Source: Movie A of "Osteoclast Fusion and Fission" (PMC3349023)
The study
The authors use live cell imaging over several days to follow osteoclasts, the multinucleated bone-resorbing cells that arise from mononuclear precursors of the monocyte lineage. They film mouse osteoclasts generated in vitro and native osteoclasts isolated from rabbit bone, and ask what happens to the multinucleated cell after it has been formed.

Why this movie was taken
It shows the in vitro mouse culture. Bone marrow cells from tibiae of 6-week-old C57BL/6J mice were precultured for 3 days with M-CSF and RANKL, which drive osteoclast formation. Medium was refreshed on day 3 and the cells were then imaged, for up to 68 h in the experiment as a whole. Single-panel, wide-field phase contrast, ×40 objective, 37 °C, 5 % CO2; there is no fluorescent marker. The printed clock (hours, top left) runs from 0 to 19.89 h over 240 frames, so about 5 min per frame. The label also prints frame number and temperature. No scale bar is given.

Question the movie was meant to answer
How do multinucleated osteoclasts behave towards neighbouring cells over time, and does their size or number change?

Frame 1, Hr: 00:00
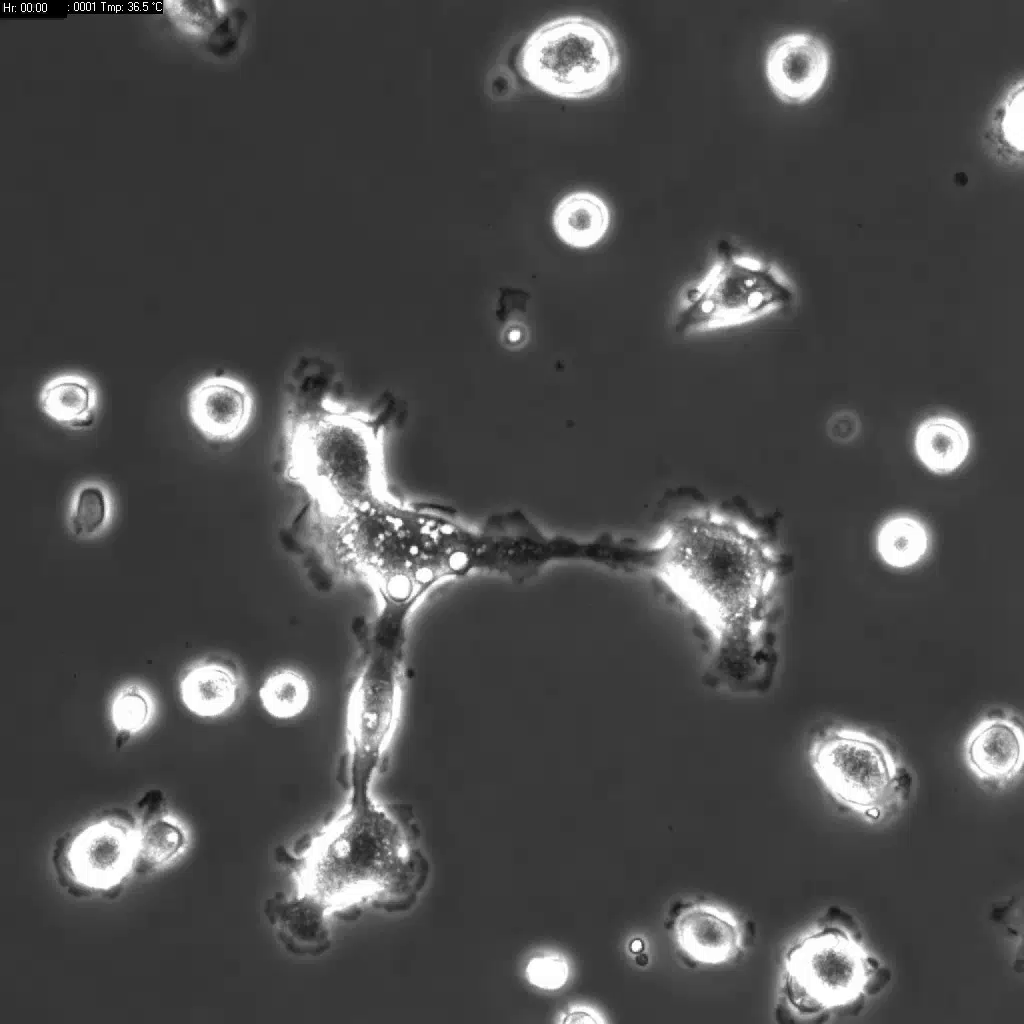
Bone marrow precursors of the monocyte lineage are becoming osteoclasts here. From other work, M-CSF acting through c-Fms keeps them alive and dividing, while RANKL acting through RANK induces NFATc1 and fusion genes such as DC-STAMP, so that mononuclear cells merge into multinucleated bone resorbers. Fusion is usually treated as the end of that path; the movie asks whether the large cell then stays intact, keeps growing by fusion, or gives up parts of itself.

After three days of RANKL, one large branched osteoclast-like complex dominates a sparse field. Its vacuole-rich centre adjoins a thick upper lobe and connects through two narrow cytoplasmic arms to two distant, spread bodies. Thin, dark ruffled lamellipodia fringe the outer ends, so each end is probably pulling its own way and holding the arms under tension. A spindle-shaped swelling in one arm could be a separate cell lying on it or cytoplasm within it. One still frame cannot tell whether these bodies are fusing, separating or merely touching, and the nuclei cannot be counted.

Most neighbours are round, phase-bright and weakly spread, probably precursors or small osteoclasts, some perhaps still re-attaching after the medium change; a few already extend small ruffles.

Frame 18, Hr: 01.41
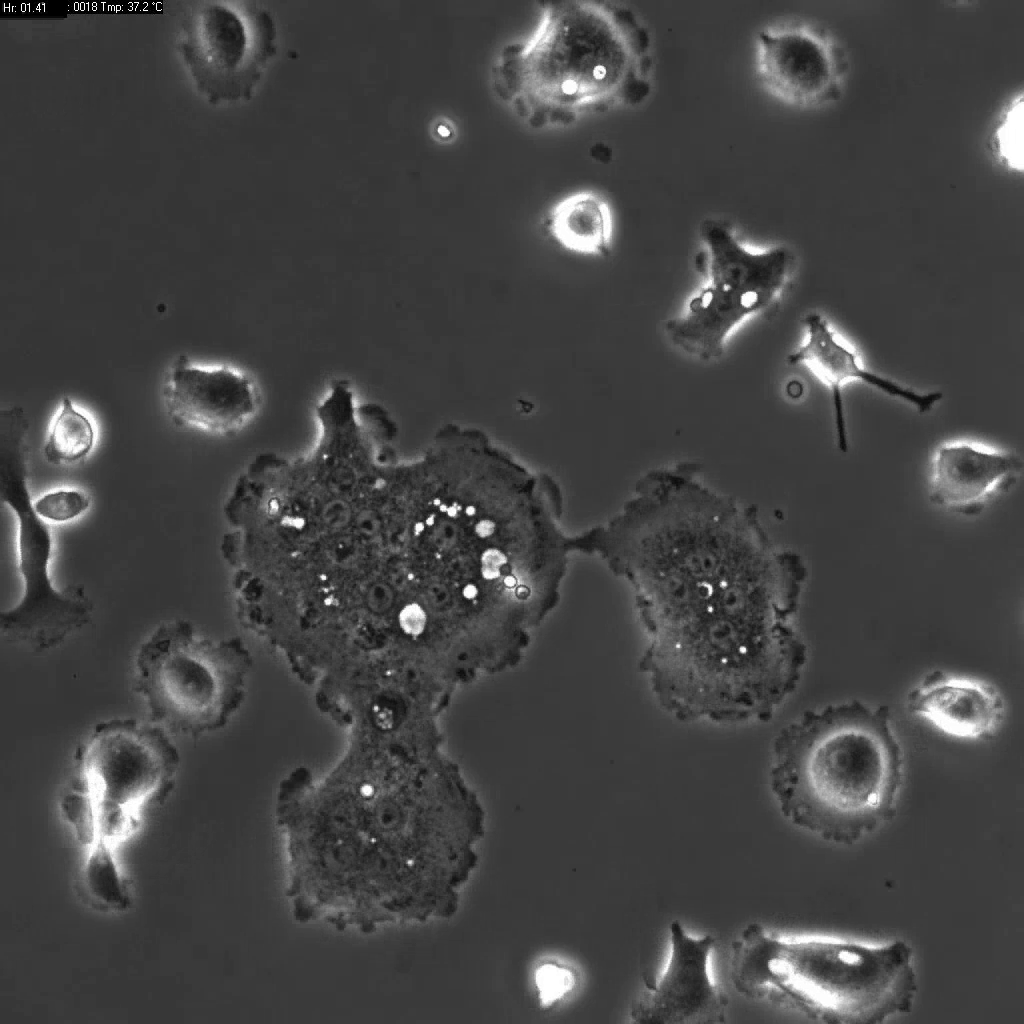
The osteoclast complex is re-spreading rather than breaking up. Its thick, phase-bright lobes flatten into thin sheets with ruffles all round, probably as Arp2/3-driven actin growth and new podosome adhesions extend the margin. Most neighbours flatten over the same 1.4 h while the clock label warms from 36.5 to 37.2 °C, so recovery from the medium change and cooling is a likely shared cause. Flattening exposes several ring-like nuclei in each of the three bodies.

The lower arm widens steadily into a broad bridge with no visible boundary, its spindle swelling now blended in. This fits continuous cytoplasm, but whether one retracted cell is refilling or partners have just fused remains open. The other arm first thins to a thread, then shortens and thickens as the bodies spread toward each other, so my earlier idea that the ends were pulling apart now looks doubtful. No neighbouring mononuclear cell visibly joins the complex, so its larger area reflects spreading, not proven growth.

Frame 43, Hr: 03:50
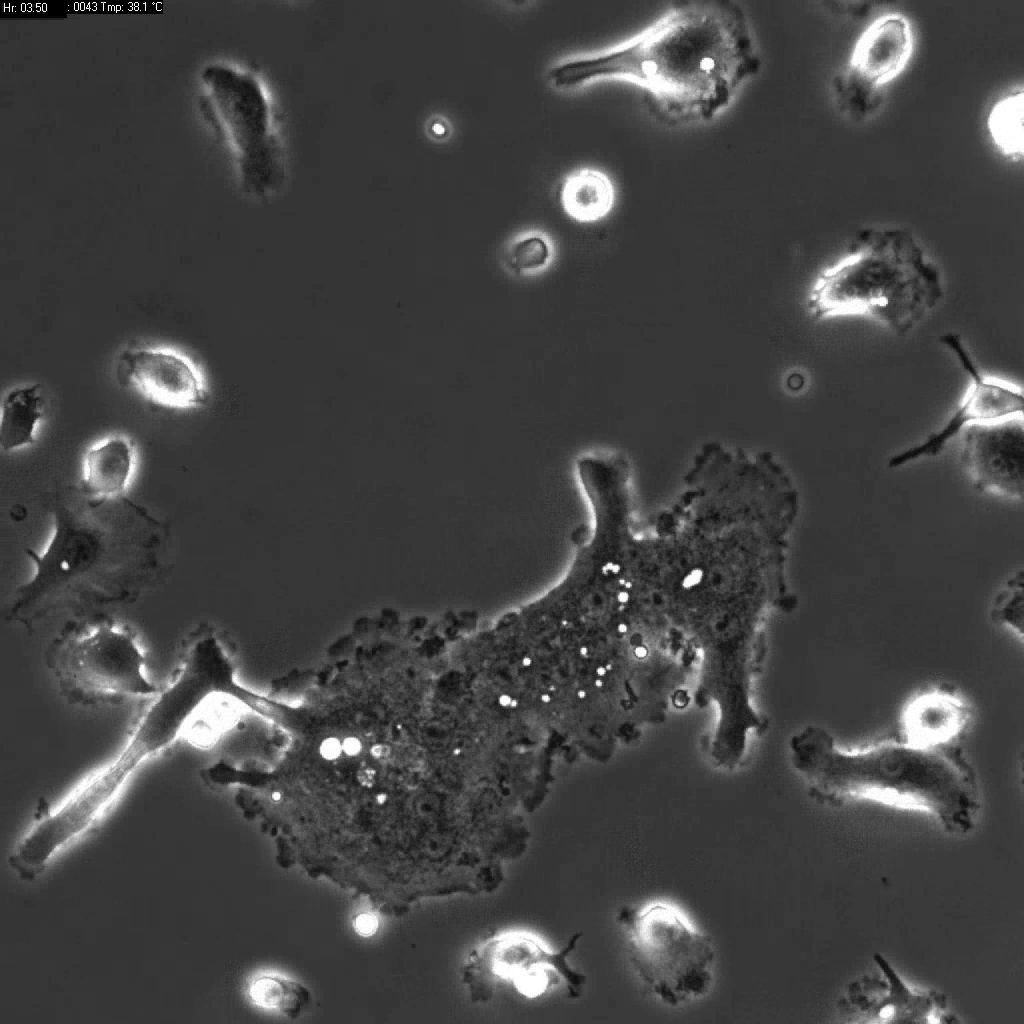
The osteoclast complex contracts, shifts and gathers its three bodies into one long sheet. The first sign is local: at about 1.7 h a smooth, dark-rimmed disc swells out where the upper and lower bodies meet, breaks open within about 10 min, and dark bands then line both flanks. It could be a circular dorsal ruffle or an expanding podosome ring; actin is not labelled. From about 1.8 h the upper and lower bodies draw in, and by 2.1 h their margins are thick and phase-bright and the arm to the third body stretches. This is probably a burst of RhoA–myosin II contraction with podosome release, so I dismissed tension in that arm too readily. The cell then re-spreads over different ground, leaving its original upper territory behind a smooth, concave, apparently tensed edge, while ruffles extend along much of the opposite margin.

The third body's arm shortens again, becomes broad contact by about 2.8 h, and is now a wide bridge without a visible boundary. Cytoplasm probably mixes here, but phase contrast cannot separate new fusion from widening of an old connection.

A long neighbouring cell has touched the left margin since about 2.5 h without being absorbed; a thin process now links them, perhaps adhesion only. In this culture, contact evidently need not mean prompt fusion.

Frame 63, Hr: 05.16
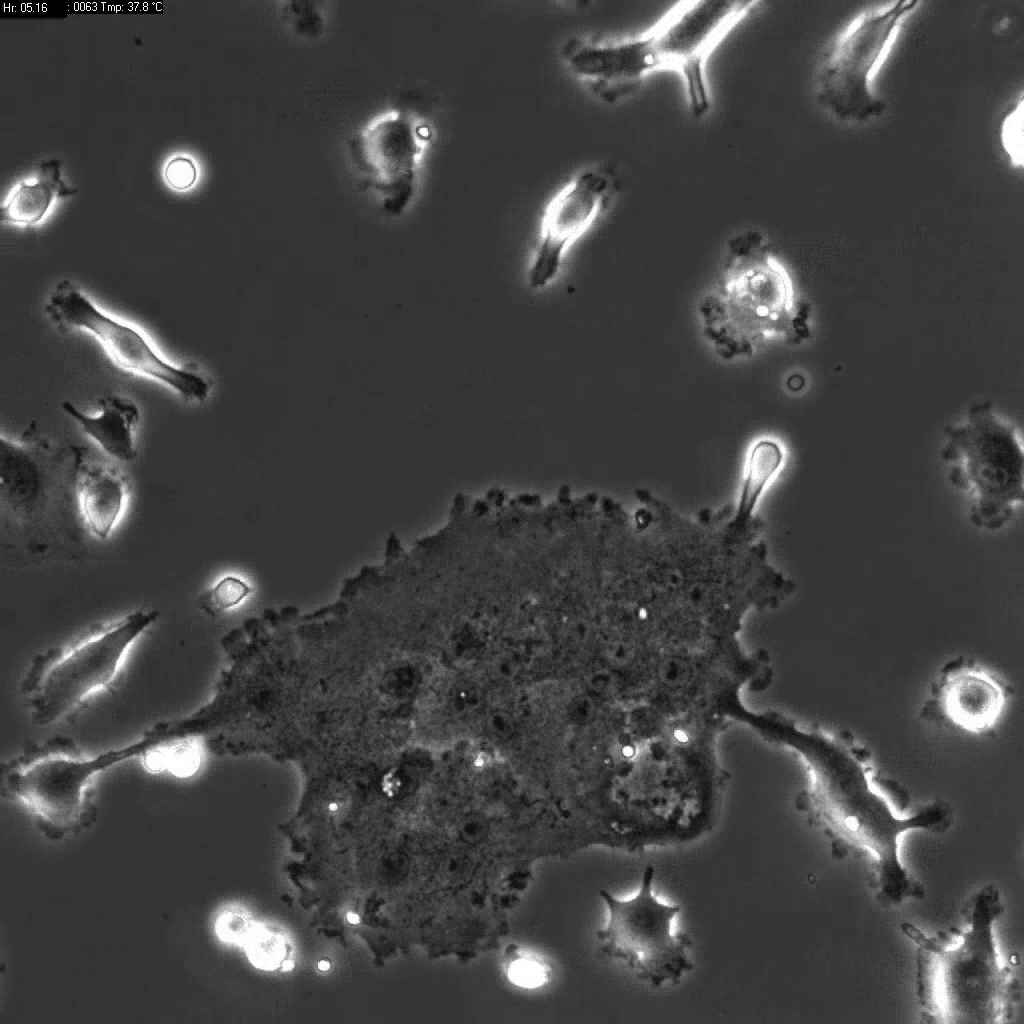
The osteoclast complex consolidates into one broad sheet and probably begins to take in the long neighbour on its left. Its concave upper edge refills with ruffles, the waist disappears, and ring-like nuclei lie scattered through it without internal boundaries, so it now behaves as one cell. Many phase-bright vacuoles also vanish as it flattens.

The left neighbour's link shortens and broadens from about 4.1 h. By 4.9 h its near end has spread into the margin, carrying a nucleus-like spot, while its far end stays outside on a thin stalk. My "adhesion only" reading now looks less likely; if this is fusion, it followed some two hours of contact.

A second neighbour touches the tip of the cell's lower right arm at about 3.9 h and stays joined by a narrow process, still distinct. The upper right lobe draws in, leaving a phase-bright bulb on a stalk, probably a retraction tail, though a fragment being shed is possible.

From about 4.9 h a dark-rimmed patch opens at the lower right margin, and by 5.16 h it encloses a granular, partly bright interior. It resembles the disc seen before the earlier contraction, so this cell makes such rings repeatedly, but this one is not followed by a general retraction.

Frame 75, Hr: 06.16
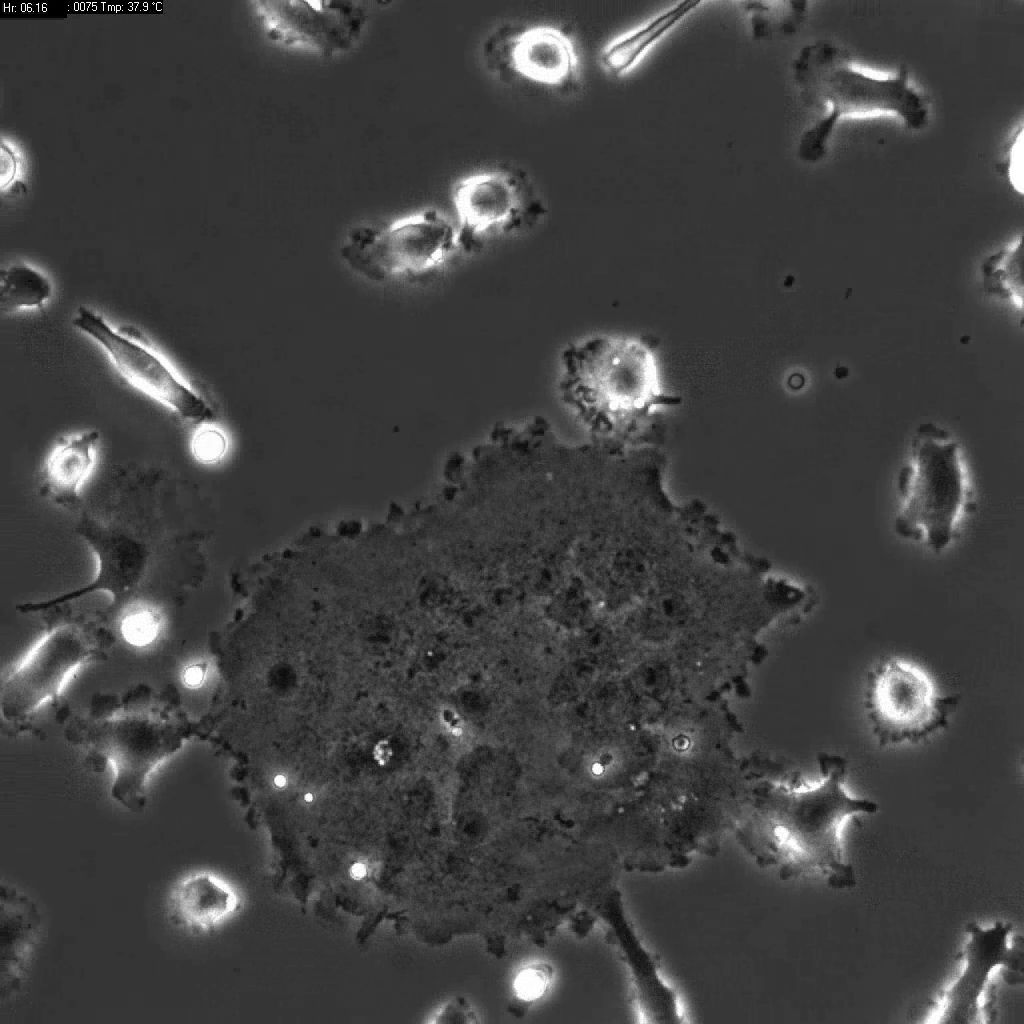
The osteoclast makes, breaks and remakes links with its neighbours while its main sheet stays whole. The left neighbour's stalk thins to where two round, bright cells sit on the margin, then lets go by about 5.8 h. The released cell rounds up, ruffles and is touching the margin again by 6.16 h, so it survives. My reading of the osteoclast taking in that whole neighbour looks wrong. The nucleus-like spot stays in the osteoclast, so one partner may have fused while another left, or a joined cell may have split off. Without a membrane or cytoplasmic marker, simple detachment is equally possible.

The dark-rimmed patch at the lower right collapses: bright folds fill it at about 5.25 h, and by 5.4 h only a cluster of fine phase-bright vesicles remains. A smaller disc repeats this from about 5.7 h. That sequence suits a circular dorsal ruffle closing into macropinosomes, probably gulping medium, though no fluid tracer proves uptake.

On the right, the arm shortens as the osteoclast advances, bringing the second neighbour into broad but still distinguishable contact. A spiky cell below reaches up with a process by about 5.7 h, and its link thickens; another cell meets the advancing upper margin. None yet proves fusion. The phase-bright bulb disappears by about 5.5 h, probably a retraction tail pulled in, though detachment was not excluded.

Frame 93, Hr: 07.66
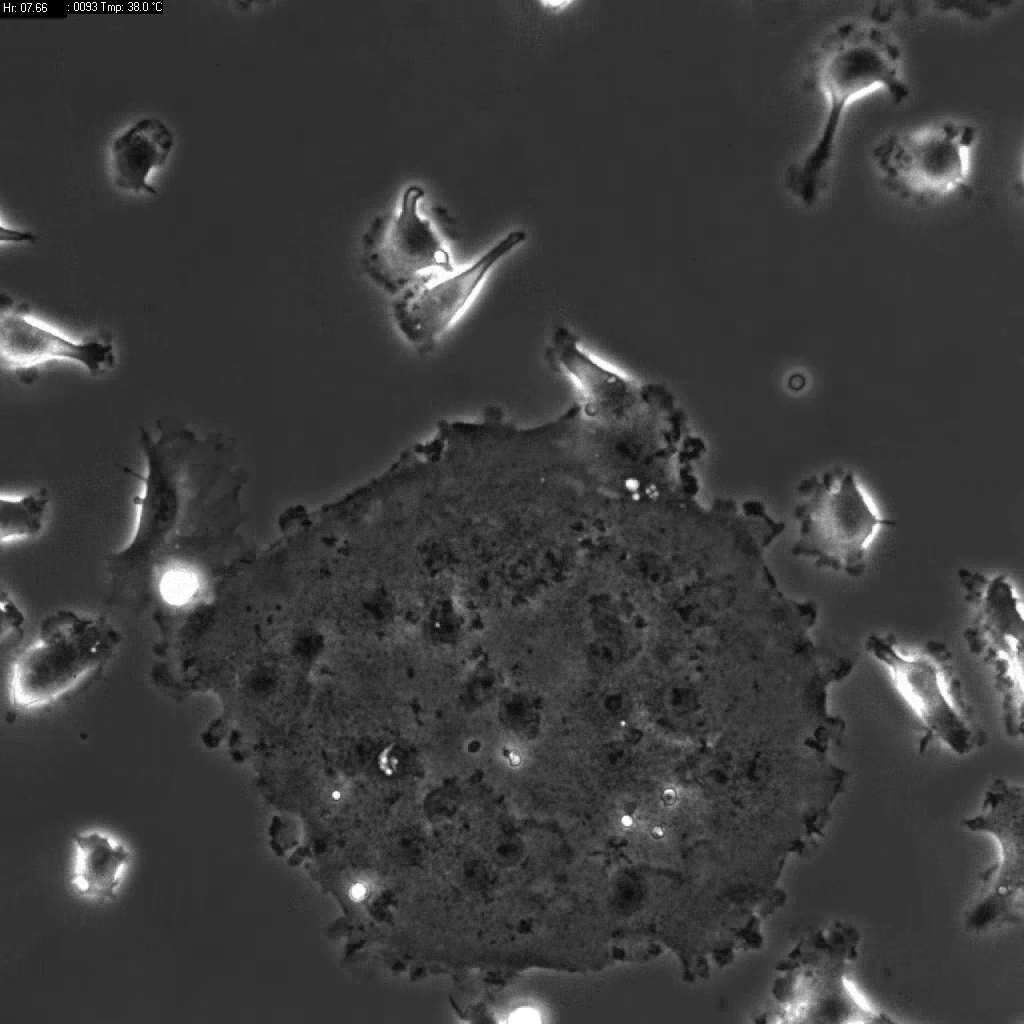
The osteoclast is now growing, probably by fusing with neighbours one after another. The right-hand neighbour stretches out and narrows to a tapering tail by about 6.9 h, as a row of about three ring-like nuclei appears at its base and stays inside the sheet; its tail is a stub by 7.2 h and gone by 7.4 h, with no departing cell. This is the clearest evidence so far of true fusion, and it suggests that this partner was itself multinucleated. The spiky cell below sends its dark nucleus in and shortens into the sheet by about 6.9 h. The cell released earlier on the left carries its nucleus in by about 6.75 h, so its detachment looks like a pause before fusion.

The upper neighbour stays attached for over an hour; its body now opens broadly into the sheet, with bright vesicles at the junction, although its tail remains outside. In other work, DC-STAMP and actin-rich protrusions promote such membrane merger, so slow, tail-last entry probably reflects a small pore widening as cytoplasm flows in.

The osteoclast becomes larger and rounder, with nuclei scattered throughout, though spreading also contributes. The pale, flat cell at its upper left touches it without merging, so contact still does not guarantee fusion.

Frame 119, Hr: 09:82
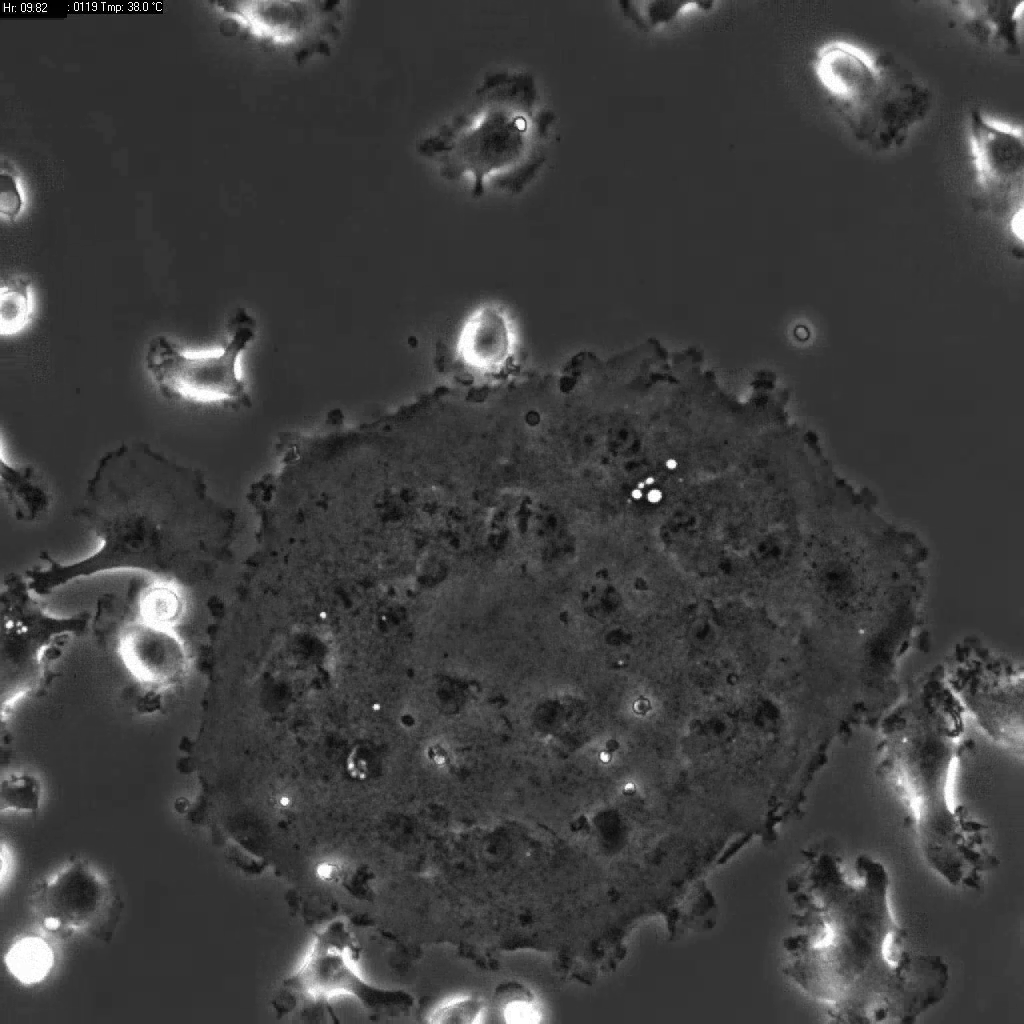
The osteoclast keeps growing by taking in selected neighbours. The upper cell's tail shrinks to a thin stalk with a knob by about 7.9 h and is gone by 8.1 h, while its bright vesicles stay inside the sheet, strengthening the case for fusion. Two cells on the right then follow in turn. The first meets the margin by about 8.0 h, loses its bright outline by 8.4 h and leaves a dark, nucleus-like patch inside. The second touches around 8.5 h, alternately rounds and ruffles against the margin for nearly an hour, then opens into the sheet between about 9.4 and 9.6 h, leaving a nucleus-like spot near the new edge. Contact to entry therefore takes roughly half an hour to an hour here, against slower cases before, which suggests partners differ in fusion readiness. The added membrane and cytoplasm probably help widen the sheet, alongside ruffle-driven spreading; a lower-right indentation refills as well.

Other encounters end differently. The pale, flat cell repolarises repeatedly beside the osteoclast without joining it; it is perhaps a stromal cell or non-competent macrophage. The paired cells above separate, and one now touches the upper margin, still distinct.

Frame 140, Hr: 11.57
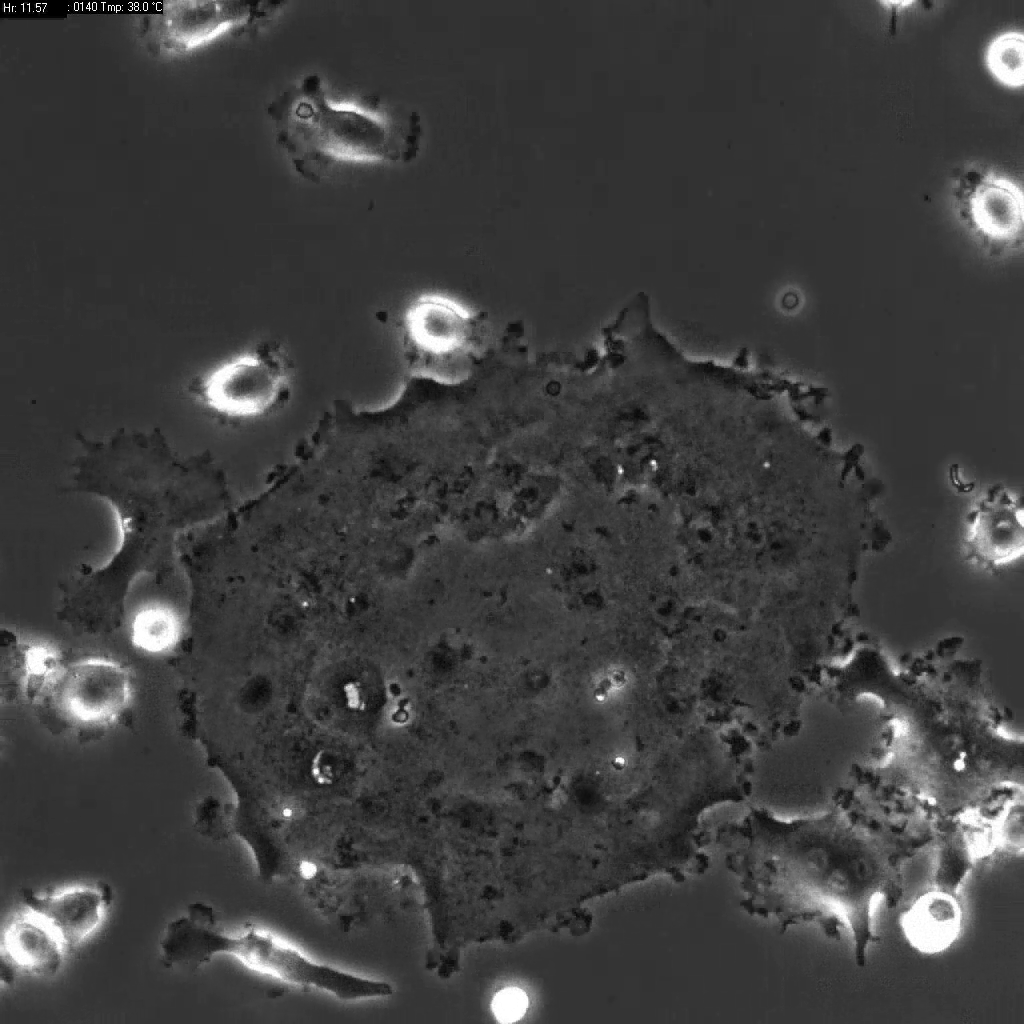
The osteoclast pauses in its growth: its area stays roughly constant and I see no neighbour clearly entering it over these 1.75 h, despite many encounters. The upper cell lets go of the margin, then docks again by 11.57 h. The cell below stretches into a spindle and leaves. The pale, flat cell moves off trailing a thin tail, turns back by about 11 h and now lies broadly against the left margin with its edge still visible. Competent partners may be scarce nearby, or docking may not yet have progressed to fusion. On the right, two ruffled neighbours reach the retreating margin in turn and are now the likeliest candidates, though both remain distinct.

The osteoclast's edge is also remodelling. Its right side draws back, while smooth, concave arcs between points appear along the lower margin, probably where actomyosin pulls between remaining adhesions. Inside, the vesicles brought in by the upper cell disperse or shrink, and a bright inclusion elsewhere enlarges within a round, clear zone, perhaps a vacuole or engulfed debris.

